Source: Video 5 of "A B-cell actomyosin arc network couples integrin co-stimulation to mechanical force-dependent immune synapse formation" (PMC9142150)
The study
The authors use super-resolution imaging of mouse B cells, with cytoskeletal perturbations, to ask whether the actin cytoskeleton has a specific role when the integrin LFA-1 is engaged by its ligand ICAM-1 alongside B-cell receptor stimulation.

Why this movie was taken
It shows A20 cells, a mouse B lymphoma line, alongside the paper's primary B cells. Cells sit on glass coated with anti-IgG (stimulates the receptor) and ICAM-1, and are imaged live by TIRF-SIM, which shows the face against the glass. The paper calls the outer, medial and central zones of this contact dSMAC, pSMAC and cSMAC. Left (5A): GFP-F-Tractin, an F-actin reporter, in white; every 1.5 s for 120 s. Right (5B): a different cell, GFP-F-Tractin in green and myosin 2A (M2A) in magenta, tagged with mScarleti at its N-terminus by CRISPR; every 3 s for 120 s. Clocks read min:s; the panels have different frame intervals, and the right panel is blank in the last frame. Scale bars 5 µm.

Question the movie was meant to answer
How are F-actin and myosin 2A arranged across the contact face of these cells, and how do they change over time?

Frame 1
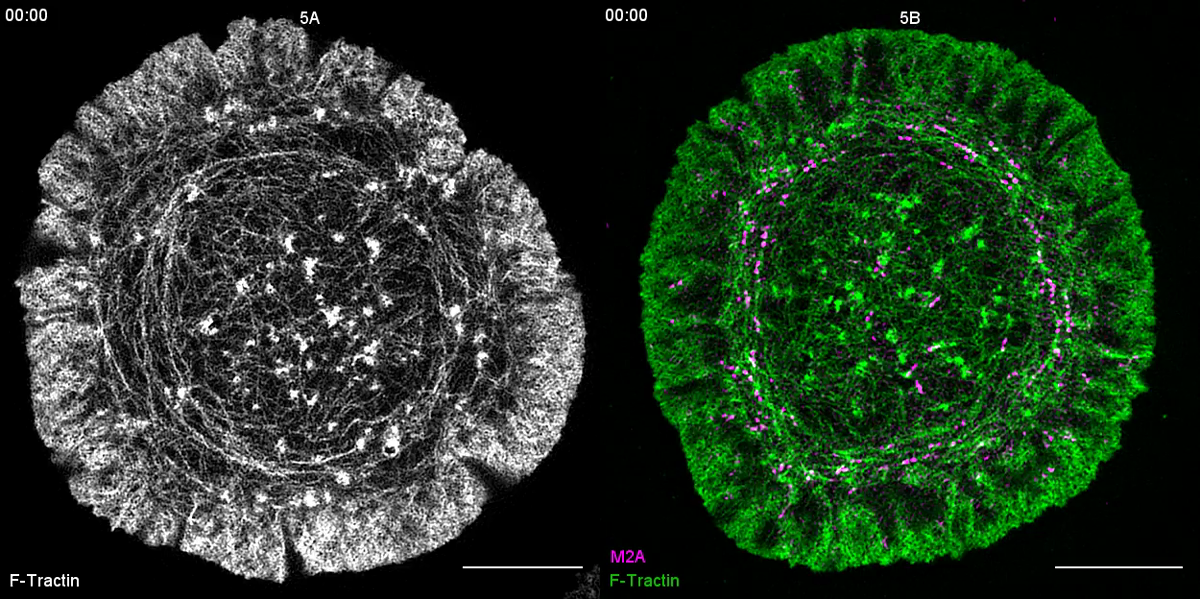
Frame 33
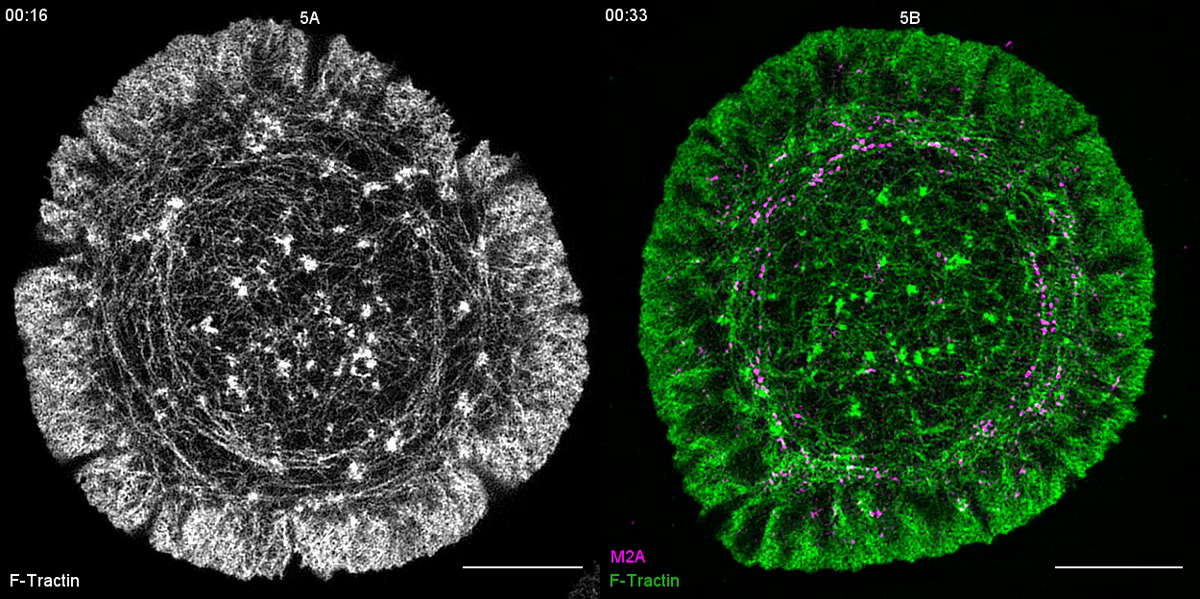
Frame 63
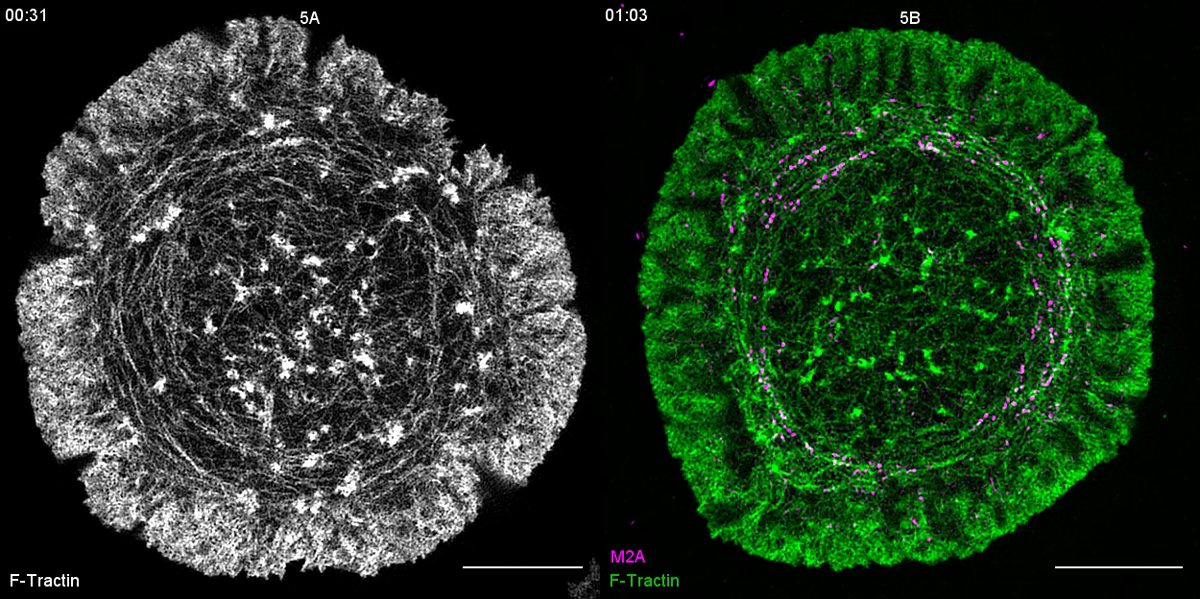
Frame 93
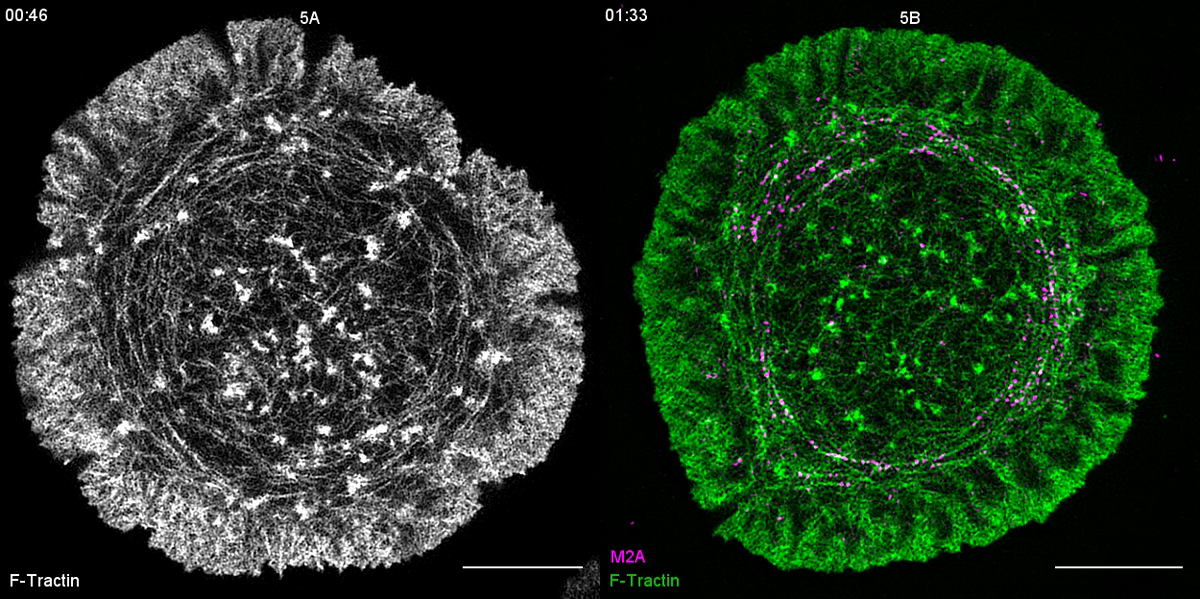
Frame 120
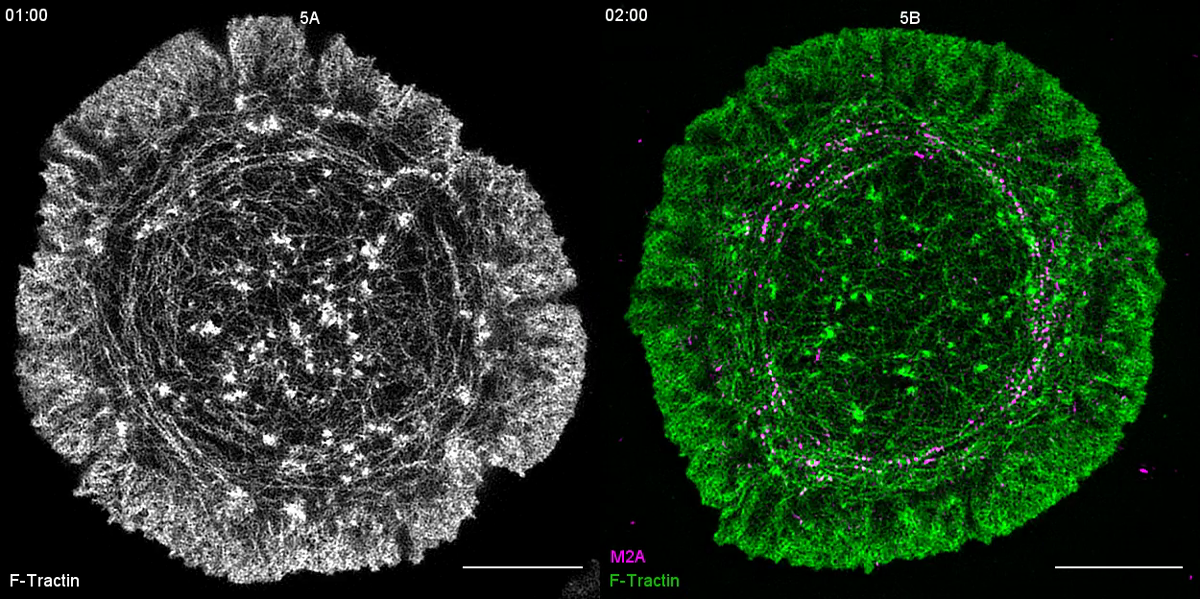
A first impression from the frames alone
Actin foci at the zone boundary assemble and fragment in place where flow changes speed. In 5A bright foci recur at the base of the rim, including under the upper rim and along the lower boundary. They break up or form over seconds with little inward travel, although fast meshwork arrives on one side and slow arcs slide past on the other. Something must hold them, such as receptor clusters, integrin adhesions, endocytic sites or podosome-like contacts with the coated glass. If they are load-bearing, they could act as friction points that help slow the flow. The two cells differ greatly in how many they have. Their identity is not given by the background.

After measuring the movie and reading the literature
Some actin spots stay while actin flows past
In two B cells pressed on coated glass, about two thirds of the bright actin spots in a narrow band just inside the fast-flowing rim moved at less than half the speed of the actin streaming inward beside them, but such spots are commoner in the cell centre and no slowing of the flow was detected when they formed or vanished.

B cells on glass coated with receptor-stimulating antibody and ICAM-1 make a fast-flowing actin rim and, inside it, slower arcs. The first reader saw bright actin foci where these meet, apparently fixed, and proposed them as friction points.

The limits come first. Counting every tracked focus between 1.8 and 5 µm from the edge in the two A20 cells, only 165 of 356 move at less than half the speed of the actin beside them. At the speed transition itself many ride with the flow: 25 of 62 in one cell, 25 of 43 in the other. Slow foci are two to four times denser in the centre than at the boundary. The cells do not differ greatly in number once brightness is scaled to each; only the very brightest foci are rarer in the second.

What remains is narrower but real. In a band 2.6-3.5 µm from the edge, 68 of 104 foci are slow. Median speeds are 7 against 33 nm/s in 5A and 10 against 30 in 5B. The tracker is not inventing stillness: spots planted in the images at 33 nm/s were read back at 31, and 2 of 51 were wrongly called slow. Foci last roughly 15 s, and new ones return near old positions more often than expected (20 of 70 against 9 near the boundary, 27 of 68 against 13 in the centre), though not on the rim.

The mechanical idea found little support. Flow did not change when foci appeared or vanished (p=0.77 and 0.93), foci-rich sectors were not slower, and actin just outside foci was slightly faster than at matched places. For slow boundary foci the interval excludes a median onset slowing above about 12 nm/s, with noisy single events. Two uncorrected comparisons do show flow 4-8 nm/s slower beside or just inside slow foci, so a small local drag remains possible.

Identity and cause are untested; no marker exists here. The likeliest reading is the Arp2/3-dependent synaptic foci already described in B cells (PMC6917489). Foci without ICAM-1 argue against a need for integrin ligand. Foci that also look slow on fluid bilayers weaken the idea that immobile ligand holds them. Rim-derived foci that move inward are also known (PMC10715734) and fit the drifting share.

The paper's passages I read do not discuss this, but its kymograph of apparently the same cell shows bright, nearly still streaks at the zone border, and its control A20 cells show foci, mainly central. I score it as an ordinary instance of known foci, with only the local slip newly measured.

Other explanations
Identity rivals (with the 60% above these sum to about 100%).
1. Pieces of rim network carried inward: about 18%, and the right account for a real minority. For: 25 of 62 and 25 of 43 tracks at the transition move with the flow. Against: 68 of 104 slow foci just inside.
2. Integrin adhesions or podosome-like contacts: about 11%. For: LFA-1 ligand present; nascent adhesions set the flow boundary in other cells (PMC2535565). Against: foci occur without ICAM-1 and are densest in the centre.
3. Clathrin endocytic actin: about 5%. Only about 3% of B-cell foci coincided with clathrin pits in PMC6917489.
4. Myosin-driven clusters: about 4%. M2A at foci in 5B is 1.33-1.45 times the zone mean (arcs 1.65 times their surround). This enrichment goes against dismissing myosin; colour bleed-through was not excluded.
5. Imaging or tracking artefact: about 2%. Foci also appear with phalloidin; planted spots are tracked correctly.
Separate question, foci as friction points: about 8%. Against: median flow -34.6 to -34.4 nm/s at onset (n=154, p=0.77), -36.1 to -34.1 at loss (n=152, p=0.93); sectors with more foci are not slower (Spearman 0.17, p=0.43, 24 sectors); and flow just outside foci is faster, not slower, than at matched focus-free angles (54.8 against 45.5, n=200, p=7e-6). For slow boundary foci, onset change +1.9 (95% CI -7 to +12, n=34), loss -2.7 (CI -6 to +10, n=28); single-event values scatter widely. For: beside slow foci at 1.8-3.5 µm flow is 4.5 nm/s slower than matched angles (p=0.04) and just inside them 7.7 slower (p=0.006), n=43, uncorrected among 24 comparisons. A small local drag is not excluded.

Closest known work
Nearest: PMC6917489 (passages opened). Same: B-cell synapses with dynamic Arp2/3-made actin foci among filaments, lifetime and displacement measured. Differs: membrane sheets without integrin ligand, no arcs, no comparison with rim flow. Left as new: only the measured slip between some foci and neighbouring flow at the rim-arc border in two A20 cells.
PMC10715734 (passages opened): inner foci about 1 µm behind the front, derived from lamellipodial actin by N-WASP/Arp2/3. Same: place. Differs: bilayers, foci move inward, as a part of ours do.
PMC4355629 (passages opened): WASP-dependent foci in T cells with ICAM-1; cites build-up of flowing actin over immobilised receptors. The cited originals were not opened.
PMC2535565 (passages opened): nascent adhesions locally slow flow and set the fast/slow boundary; precedent for the friction idea, which was not found here.
PMC5778112 and PMC5316839 (abstract openings only): integrin engagement slows T-cell actin flow; Arp2/3 actin patterns in HeLa cells.

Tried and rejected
A looser foci count was confused by rim texture and dropped. Enrichment at the boundary: rejected. Flow change at onset or loss and angular link to slow sectors: none. Random-rotation null for recurrence was replaced by a local sideways-shift null, which weakened the 3-4.5 µm result. 5B was first compared with the zone mean (36 of 52 slow); the stricter local comparison gave 32 of 49 and is reported. Background flow in Videos 1, 2 and 8: estimator failed, not used. The flow estimator returned -51 for a true -56 nm/s. In pixels flagged as foci it gave speeds close to the surroundings (-32 against -35 nm/s at 2.75 µm); this mask covers about 19% of the zone and includes arcs and texture, so tracks were preferred, but it does not support stationarity. Tests that cannot be run here: any marker, ligand or inhibitor test on these foci.

